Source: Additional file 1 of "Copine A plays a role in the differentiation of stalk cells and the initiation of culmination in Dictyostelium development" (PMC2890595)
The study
Dictyostelium discoideum lives as single amoebae but develops into multicellular structures when starved. The authors study copine A (CpnA), a calcium-dependent membrane-binding protein, by comparing the development of cells lacking the cpnA gene with that of their parental strain.

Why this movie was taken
It is the wild-type reference for a matching movie of cpnA- cells. The cells are the parental strain NC4A2, called wild-type in the paper, and express GFP under the act15 promoter. GFP is a general cell label, not a cell-type marker; it is shown in greyscale, bright on dark. Cells were plated at 5 × 10^7 cells/mL on a black filter in starvation buffer. Single panel, wide-field fluorescence on a dissecting microscope at 20× magnification, one image every 10 min for 28 h; the file has 165 frames. No clock or scale bar is visible in the two frames checked, and the exact development time of the first frame is not stated.

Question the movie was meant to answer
How does a field of starved wild-type cells change over about 28 h, when do changes occur, and what are the number, size and shape of any structures formed?

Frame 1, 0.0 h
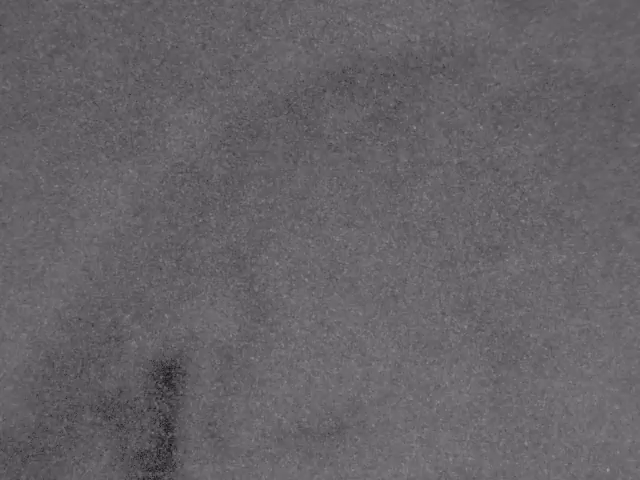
Starved Dictyostelium amoebae are the system here: solitary cells that stop growing when food runs out and pool themselves into one multicellular body. From other work, starvation switches on genes for making, sensing and degrading extracellular cAMP. Some cells begin to release cAMP in pulses, and neighbours move toward the source and relay the signal, so waves draw cells into streams and then mounds. Adhesion proteins hold them together while prestalk and prespore cells differentiate and sort. A tip then organises a finger or migrating slug, which culminates as a spore mass on a stalk. Because act15-driven GFP labels cells generally, brightness here reports mainly how much cell material is stacked in a place, not cell fate. This parental strain sets the normal timetable and the normal number, size and shape of structures, against which loss of the calcium-dependent membrane-binding protein CpnA can be judged.

At this point the population is still an unaggregated lawn. The cells form a nearly continuous, finely grained layer with no streams, mounds or cleared territories; the darker arc and strip are probably sparser plating or filter unevenness. The cells may already be changing gene expression or signalling, but a single frame cannot show either.

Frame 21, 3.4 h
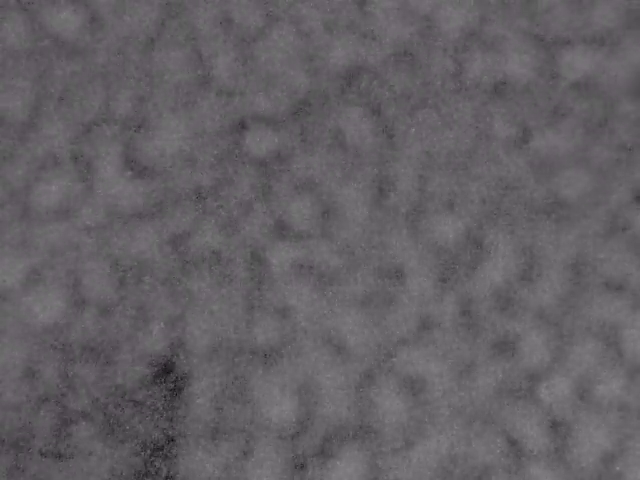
The amoebae have begun to aggregate, breaking a uniform lawn into many local gathering territories. The layer stays even for about the first 1.7 h, becomes faintly mottled by 2.2 h, then sorts quickly into rounded, brighter accumulations bordered by darker, thinned zones by 3.4 h. Because brightening in the patches comes with dimming right beside them, cells are probably moving inward and piling up, rather than making more GFP.

The quiet phase fits the time starved cells need to build cAMP receptors, adenylyl cyclase and phosphodiesterase; many centres then probably start pulsing at once and recruit their neighbours. Images every 10 min are too sparse to resolve cAMP waves, which recur every few minutes in other work. Long streams are absent, probably because cells this crowded travel only short distances. The accumulations are still broad, soft-edged and connected, so these are early, loose aggregates rather than compact mounds.

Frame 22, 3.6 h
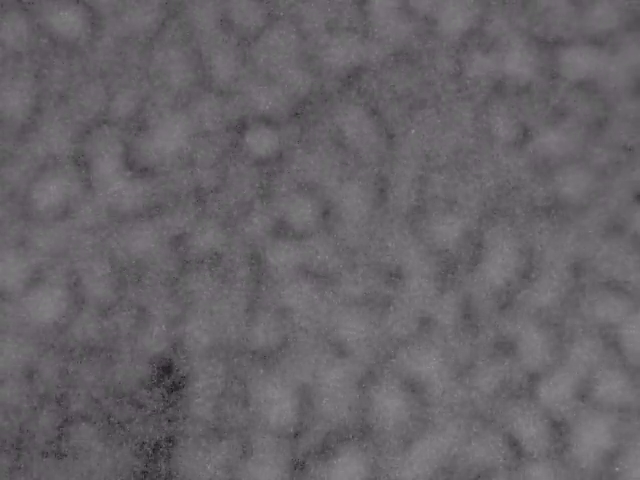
The loose aggregates hold their positions over these 10 minutes while condensing slightly further. The same rounded accumulations sit beside the same thinned zones, including the small patch ringed by a cleared border, and cell-dense bridges still join many neighbours, with no merging or new centres. Contrast between patches and gaps rises by about 5–10%, and the change follows the territories already laid down, so cells are probably still leaving the gaps for the patches.

This persistence supports reading the patches as real accumulations of cells. Travelling cAMP waves, or the brief cell-shape changes that accompany them, would probably have shifted, although one 10-minute step cannot rule out a repeating pattern sampled at a similar phase. In other work, chemotaxing amoebae crawl roughly 10 µm per minute, so individual cells could have moved several cell lengths. The net redistribution is nevertheless small, probably because cells move in short steps with each cAMP pulse, within a crowded layer whose territories are already set.

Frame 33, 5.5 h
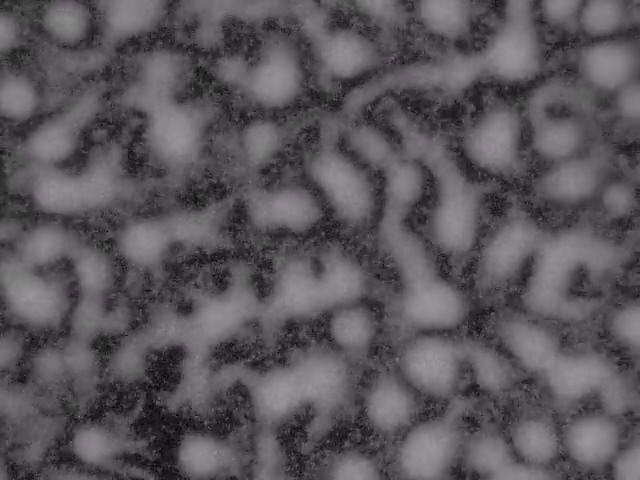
The amoebae have moved from loose gathering to full aggregation, draining the lawn into dense, separate mounds and short streams. Boundaries sharpen gradually to about 4.4 h; clearing then accelerates, and by 5.1 h dark, nearly emptied gaps separate most territories while the aggregates brighten, as expected if cells pile up. A sprinkling of stragglers remains between them.

Streams do form, correcting my earlier view that crowding made them unnecessary: the evenly covered upper-middle region splits into curved cords, several swelling at one end into a club-shaped head where cells probably accumulate. In other work, cells in streams follow head to tail, relaying cAMP from their rear and held together by adhesion proteins such as CadA and CsaA. Curled and ring-shaped aggregates, one with a central hole from about 4.3 h, may reflect rotating cAMP waves, though uneven local clearing could also produce them. Many territories contract nearly in place, so local recruitment still dominates. No tips are evident yet.

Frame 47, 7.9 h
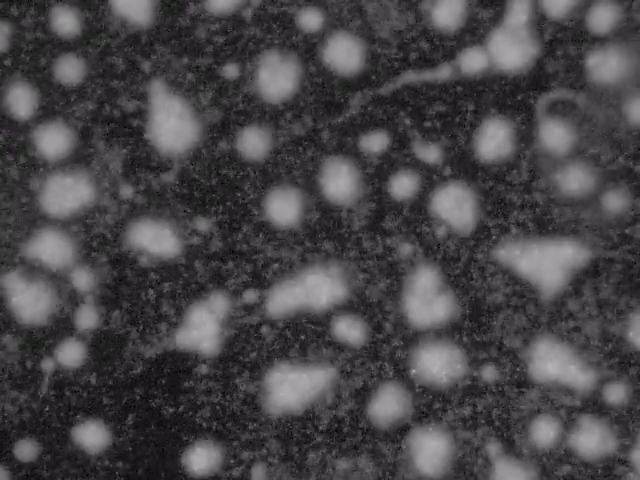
The amoebae have finished most of their aggregation, turning streams into separate, compact mounds. Until about 6.7 h tapering tails shorten into their swollen heads, as expected if cells flow inward, and the C-shaped aggregate fills its gap to become a solid triangle.

Streams also break from the start of this interval. A long cord above the centre pinches between 5.6 and 6.0 h, leaving a small round mound behind a tapering one, and a neighbouring tail is cut off by 6.8 h. The large branched aggregate thins at its waist and separates into two mounds by 7.5 h, while the curved stream at the left becomes a row of small mounds by 7.9 h. Mound size is therefore set by fragmentation as well as recruitment. In other work, secreted counting factor limits group size by altering cell adhesion and motility (PMC3341216); local contraction around new centres probably acts here. One long, thinning stream and a thin loop persist, and scattered cells stay outside.

Larger mounds become brighter and lumpy by 7.5–7.9 h, probably from tighter packing and perhaps early subdivision into tip-forming centres, but no clear tips project yet.

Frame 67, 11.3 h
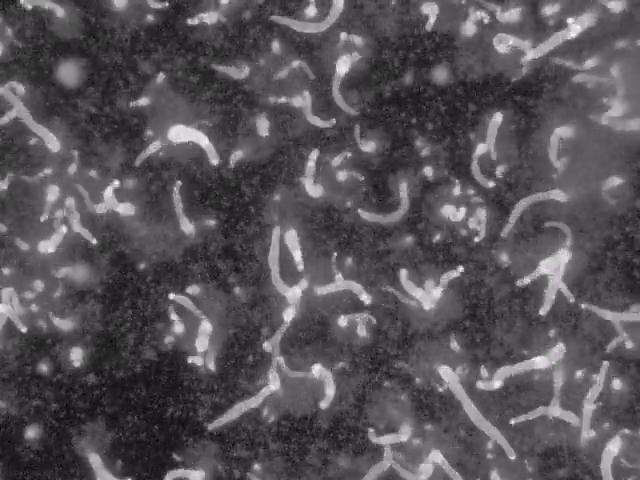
The mounds have made tips and stretched into fingers, many probably already slugs lying on the filter. Bright spots appear within them by 8.4 h and become compact, sharp-edged cores by 9.0 h. These turn pointed by 9.6–10.1 h, and elongation is fastest from 10.1 to 11.3 h. As the fingers grow, the parent mounds shrink to faint halos, so existing cells are being redistributed. In other work, prestalk cells sort to the tip, whose cAMP signals organise those behind; this general GFP label cannot show that sorting.

Large mounds often yield several fingers: the triangle sprouts multiple arms, and one upper-middle mound splits into several small cores by 9.0 h. This supports the earlier guess that lumpiness marked subdivision, probably because one tip cannot suppress rivals across a large mound. Some Y-shapes may instead be neighbours touching, since fingers separate at 10.8 h meet by 11.3 h.

Timing is only loosely synchronous: a few round mounds remain tipless, and the last long stream has broken up and faded.

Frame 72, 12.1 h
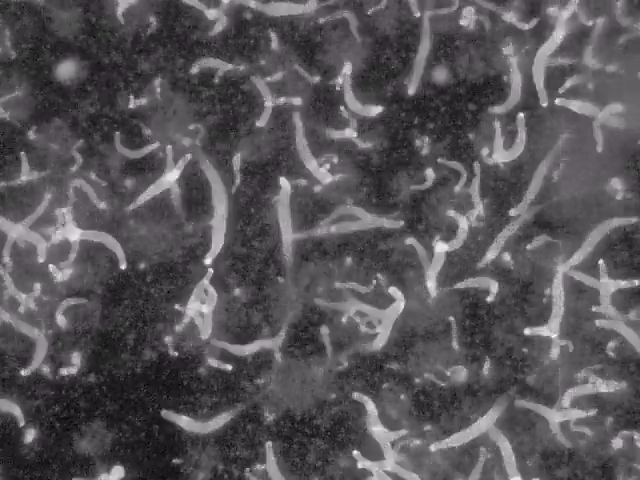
The fingers have become migrating slugs, leaving the sites where they formed. The brightest upper-left finger swings round, lengthens and dims between 11.3 and 12.0 h, as expected if a raised, thick body lies down and spreads along the filter. The joined pair near the centre parts by 11.8 h: one partner straightens, the other extends sideways, and the chain beneath them becomes another slug, leaving only a faint patch of residual cells. The triangle's arms likewise lengthen and spread away.

In other work, periodic cAMP signals from the tip guide the cells behind it, which generate traction inside a slime sheath. Many slug ends carry a small bright spot, probably an upturned or tightly packed tip.

Two lower-right slugs cross by 11.4 h and then shift their junction, strengthening the view that many branched shapes are contacts. The cluster right of centre is still tangled, so its members may be merging or merely overlapping. Two round, tipless bodies stay put.

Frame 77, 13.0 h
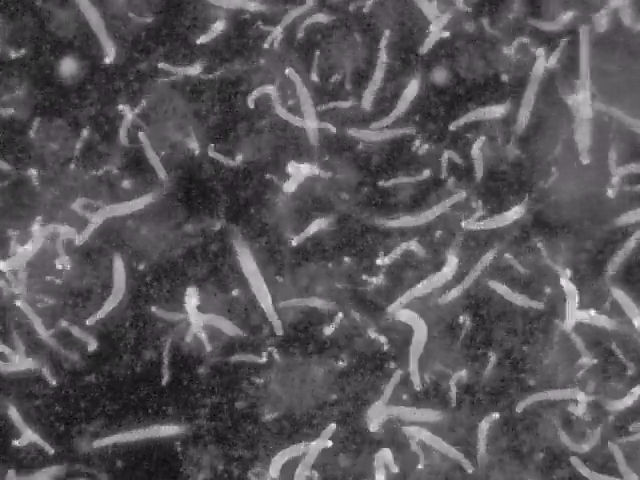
The slugs are now fully migratory, each travelling as a unit behind its own tip. The large slug left of centre advances steadily, turns between 12.5 and 12.6 h and straightens into a spindle with a fading rear. The lower-left slug also straightens as it moves away. Neighbours head in many directions, so no shared light or temperature cue is evident.

Most contacts are temporary. The overlapping central pair slides apart by 12.6 h, with tips facing opposite ways, probably because each slug retains its tip organiser and sheath. The tangle right of centre gives a mixed answer to the earlier question: one thin arm detaches by 12.3–12.5 h, while the rest draws into a bright curl and then extends as a thick slug, perhaps by fusion.

The upright central slug meets a thin neighbour and shortens into a bright, lobed body by 13.0 h. It may be fusing or rearing up; culmination is not yet evident. The two round bodies remain stationary.

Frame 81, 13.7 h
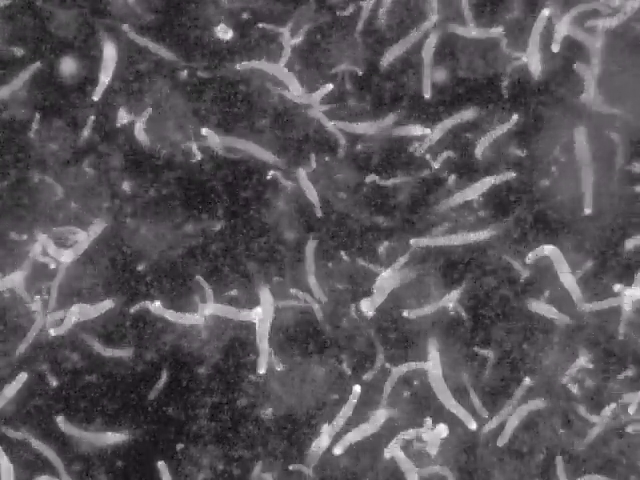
The slugs keep migrating, and the central lobed body was reorganising rather than culminating, which settles the earlier question. It flattens by 13.1 h, then by 13.3–13.5 h sends a long slug up and to the left and a shorter one the opposite way. The star-shaped cluster to its lower left behaves similarly: it bunches at 13.1 h, then draws out into slugs heading in opposite directions by 13.7 h. Competing tips probably each pull a share of the cells, although overlapping slugs separating would look the same.

Other slugs advance steadily, the curved one at lower centre by nearly a body length, its fading rear following. The V-shaped pair below the centre parts, but new contacts form as slugs run into neighbours.

One slug right of centre differs: from 13.3 h it shortens behind a bright, rounding front. Its cells are probably piling up or lifting the tip, perhaps an early halt before culmination; no stalk is evident.

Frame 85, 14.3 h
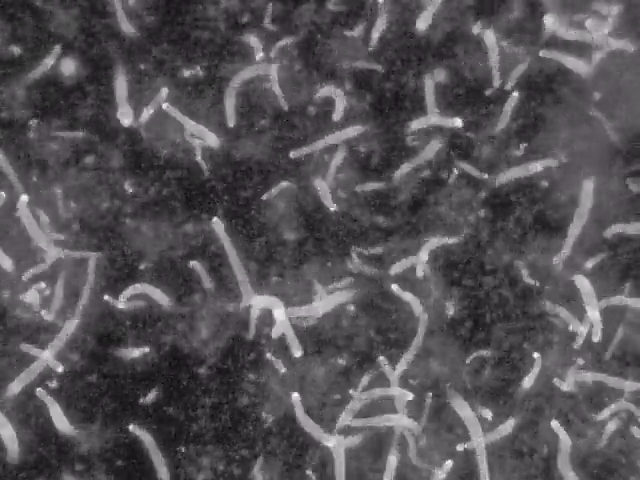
The slugs keep migrating and none has clearly begun culmination, so my suggestion of an early halt right of centre now looks wrong. That slug's bright, rounded front kinks at 13.8 h, then stretches out by 14.0 h and meets the central group by 14.2 h. Its cells had probably piled up or raised the tip before laying it back down. Shortening and brightening are therefore reversible.

The central junction grows a new leading end at 13.8 h, which extends into a long slug by 14.3 h while the opposite end swings and lengthens the other way. This fits competing tips dividing the cells, though overlap remains possible. The left tangle likewise draws out into long slugs.

At lower centre, the bright, lobed body gives way to a lattice of crossing slugs. A long upward slug appears by 14.3 h just as a nearby horizontal one vanishes, so they may have joined end to end. The two round bodies remain stationary.

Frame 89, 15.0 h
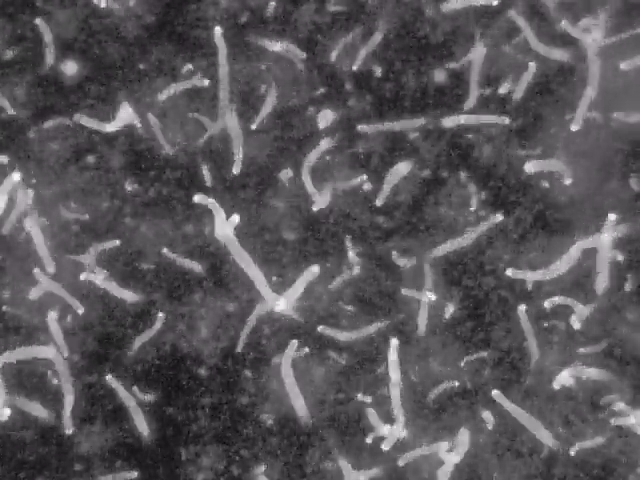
The slugs are still migrating, and their encounters now show both pooling and division of cells. In the central group, the lower arm is drawn in between 14.7 and 14.9 h, the right arm shortens, and the long upper-left slug thickens. Cells probably flow into it, favouring fusion over simple overlap. By 15.0 h an arm extends from the rear junction and a small side bump appears near the front, perhaps rival tips that the leading tip cannot suppress across such a large body.

Above and to the right, an upright slug shortens into a horizontal partner by 14.7 h; the combined body stretches both ways by 14.9 h, then parts into two slugs with tips facing outward. Opposing tips probably pulled it apart, though two slugs sliding past each other remain possible. The lower-centre lattice also disperses.

Near the upper middle, one hooked slug contracts into a compact, rounded body, perhaps lifting upright. Since such shortening has reversed before and no stalk shows, culmination is not established. Both older round bodies stay put.

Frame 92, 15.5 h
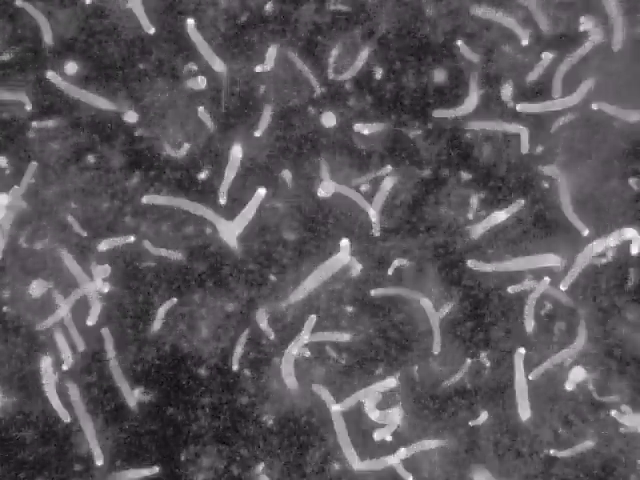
The slugs are still migrating, and one large slug is now dividing under two competing tips, supporting my guess about the side bump. In the central slug, the bump lengthens into an arm by 15.2 h, and by 15.5 h two similar arms diverge while the shared rear shortens. The second tip has probably recruited cells from the common body after escaping the first tip's inhibition. The arm at the old rear junction also becomes an independent slug by 15.4 h, leaving a thin fragment behind. The long upper slug parts into two, although it may have been an overlapping pair.

Elsewhere, a few slugs are contracting. The compact body near the upper middle becomes rounder and stays put, while one slug at the left and another at lower right draw into bright, rounded bodies by 15.4–15.5 h. From other work, slugs round up and raise their tips as culmination begins. This may be that start, but no stalk shows and earlier contractions reversed.

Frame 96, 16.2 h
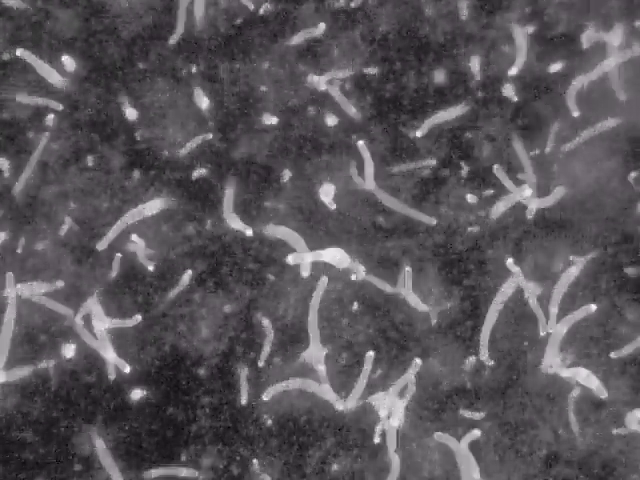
Most slugs keep migrating, but more of them are drawing into compact bodies that may be preparing to culminate. The slug at lower left shortens to a bright rounded body by 15.9 h and stays that way. In the upper centre, a slug's bright front separates from the adjoining network as a rounded body with a small knob by 16.0 h. Cells are probably packing upward around the tip, but a top-down view without a visible stalk cannot confirm it. The rounded body I flagged at lower right as possible culmination draws out again by 16.2 h, so that contraction was reversible.

A delayed mound also resumes development: the round, tipless body at upper left, stationary since the mound stage, has tightened and carries a bright, pointed tip by 15.9–16.2 h. Its long arrest was therefore a delay rather than a dead end.

Division of the V-shaped central slug now completes: its left arm separates by 16.0 h while the right arm travels away, consistent with two tips each keeping a share of cells. Just to the right, another two-pronged slug contracts into a lobed mass by 16.0 h, then sends out a thick leftward extension by 16.2 h, meeting the arriving slug; fusion or overlap remains unresolved.

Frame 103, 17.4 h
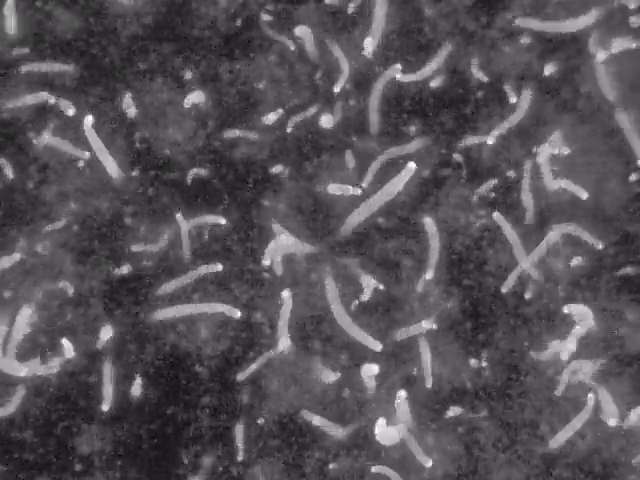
The slugs are still migrating, with cells repeatedly pooling and then being divided among competing tips. In the central group, a slug arrives from the upper left as the lobed mass becomes a multi-armed knot by 16.7 h. By 17.1 h long slugs extend from the knot to the upper right and downward; by 17.4 h both have pulled free, leaving a squat, triangular remainder. Each tip has probably drawn off part of a shared cell mass, though separation of slugs that merely overlapped remains possible. At the left, an arm of the branched cluster similarly becomes an independent slug by 17.2 h.

Both delayed round bodies now develop. The upper-left one bends out and has left its site by 17.4 h, while the upper-right one gains a bright tip at 16.4 h and becomes pointed.

The first stalk may already be forming. A tiny body at lower right shows a thread from about 16.6 h, which lengthens from a fixed foot as the body rounds and moves off; a slime trail could look similar. The upper-centre body with a knob instead stretches into a short slug by 16.7 h, so it was not preparing to culminate. At lower centre, a curved slug shortens to a bright-headed stub within the last 10 minutes, and at lower right larger bodies coil and thicken, perhaps lifting their tips.

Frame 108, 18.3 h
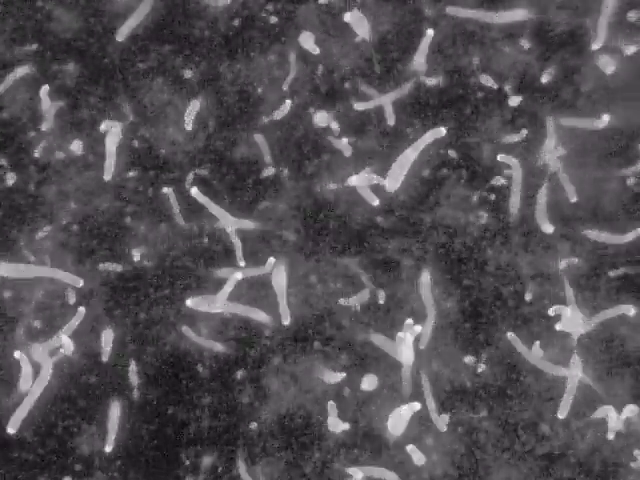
The slugs are still migrating, and the squat central remainder proves to be a living, divisible mass, not abandoned residue. It rounds up by 17.6 h, stretches both ways by 17.8 h and separates by 17.9 h into slugs heading up-left and downward. Opposing tips have probably each organised a share of the cells, although overlapping slugs unfolding could look similar. Just to the left, a small bright knob on another slug at 17.9 h lengthens into an arm by 18.3 h, perhaps a new secondary tip or a neighbour climbing over it.

The thickened lower-right bodies open into a many-armed cluster, so that contraction was not committed culmination. At lower centre, the bright-headed body extends to meet an arriving slug by 17.9 h; the contact then parts, leaving a compact body and a knobbed knot, perhaps several raised tips. A neighbouring stub rounds up by 17.9 h and stays round, while a slug at the top shortens into a pear shape.

The smallest bodies are the likeliest culminants. The tiny lower-right body is a compact drop by 17.9 h while its thread stays anchored in place, and by 18.3 h the small lemon-shaped body at lower left has grown a thin tail toward its base. These are probably stalks, whereas no larger body clearly has one.

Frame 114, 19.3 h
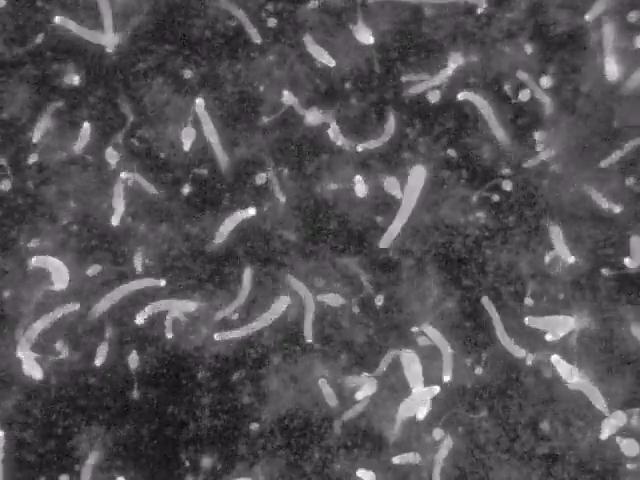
Stalk building has spread to several small bodies while most slugs still migrate. At upper left, a short slug draws into a pear-shaped body by 18.6 h and stays at its site, and by 19.3 h it and several other small bodies carry thin threads. The tiny lower-right body is now a round head at the end of an arched thread that still reaches its old foot, which favours a stalk over a slime trail. In other work, prestalk cells build a cellulose-walled stalk that lifts the prespore mass. Small slugs may commit earlier, but timing remains uneven.

Among the migrants, the central Y-shaped body draws in its side arm, stretches and thins at its waist by 18.6 h, then parts by 18.8 h into pieces led by tips at opposite ends, consistent with two organisers dividing one cell mass. The large slug beside it makes a U-turn between 18.4 and 19.0 h, its tip redirecting the whole body.

The lower-centre knot extends into the bright body below it by 19.0 h, perhaps fusing, so its knobs were not committed culminants. The neighbouring round stub also elongates again.

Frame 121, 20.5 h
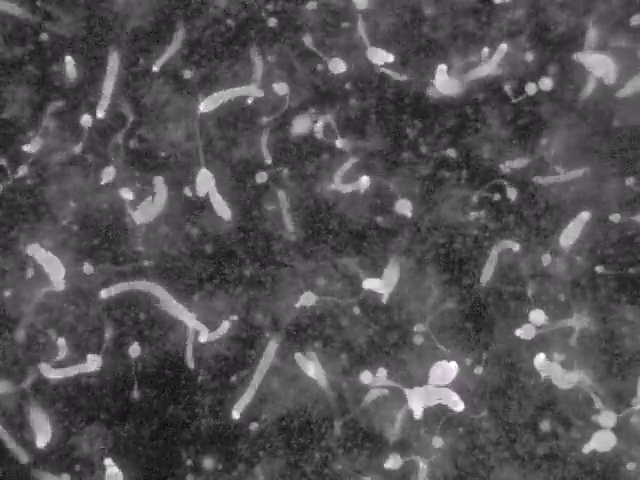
Culmination is now well under way in the smaller bodies, while larger slugs still migrate. The clearest case is the flat, branched body at right: its front draws into knobs by 20.1 h, and by 20.5 h two round heads sit on threads leading back to a pale, spread base. A short slug near the top rounds up by 20.1 h above a trailing thread, and the thread-bearing bodies at lower left change from lemon-shaped to round. Persistent threads beneath rounding heads strengthen the stalk reading over slime trails. In other work, prestalk cells enter the stalk tube as prespore cells are lifted and encapsulate; this label shows neither step.

Larger bodies lag. The broad central slug travels on until 19.8 h, then shortens into a two-lobed mass, and the lower-centre knot packs into bright lobes; either may be early culmination. At left, two slugs meet by 19.8 h and form one long, fork-ended body, by fusion or overlap.

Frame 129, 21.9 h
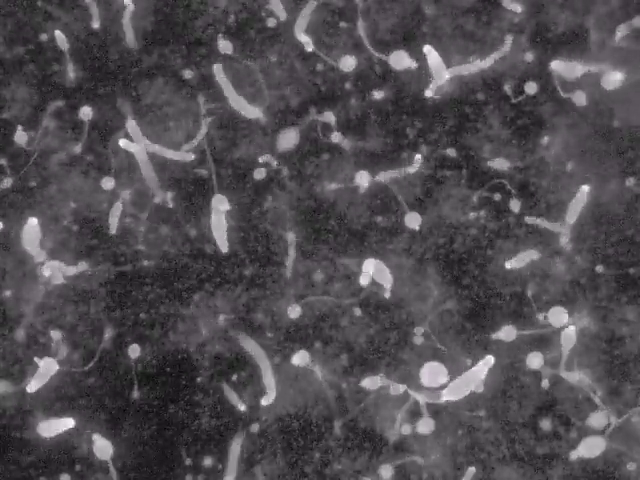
Culmination has spread from small bodies into larger ones, and a single cell mass often yields several fruiting bodies. The branched slug at lower right becomes upright lobes by 21.0 h, then a round head and a pear-shaped head rising from a common base by 21.9 h. The broad body at upper right likewise resolves into several heads, and the lower-centre knot, now better supported as culminating, forms a large round head and smaller ones on threads while one thick arm remains slug-like. Each surviving tip has probably organised its own stalk. The small round head at lower left stays unchanged on its thread, as expected if it is essentially finished.

Other slugs are still mobile. My two-lobed central mass was not committed: it stretches out by 21.0 h, then shortens and bends again. The fork-ended left body parts at 20.7–21.0 h; one piece travels left while the rear opens into two slugs, favouring overlap or only brief joining over lasting fusion.

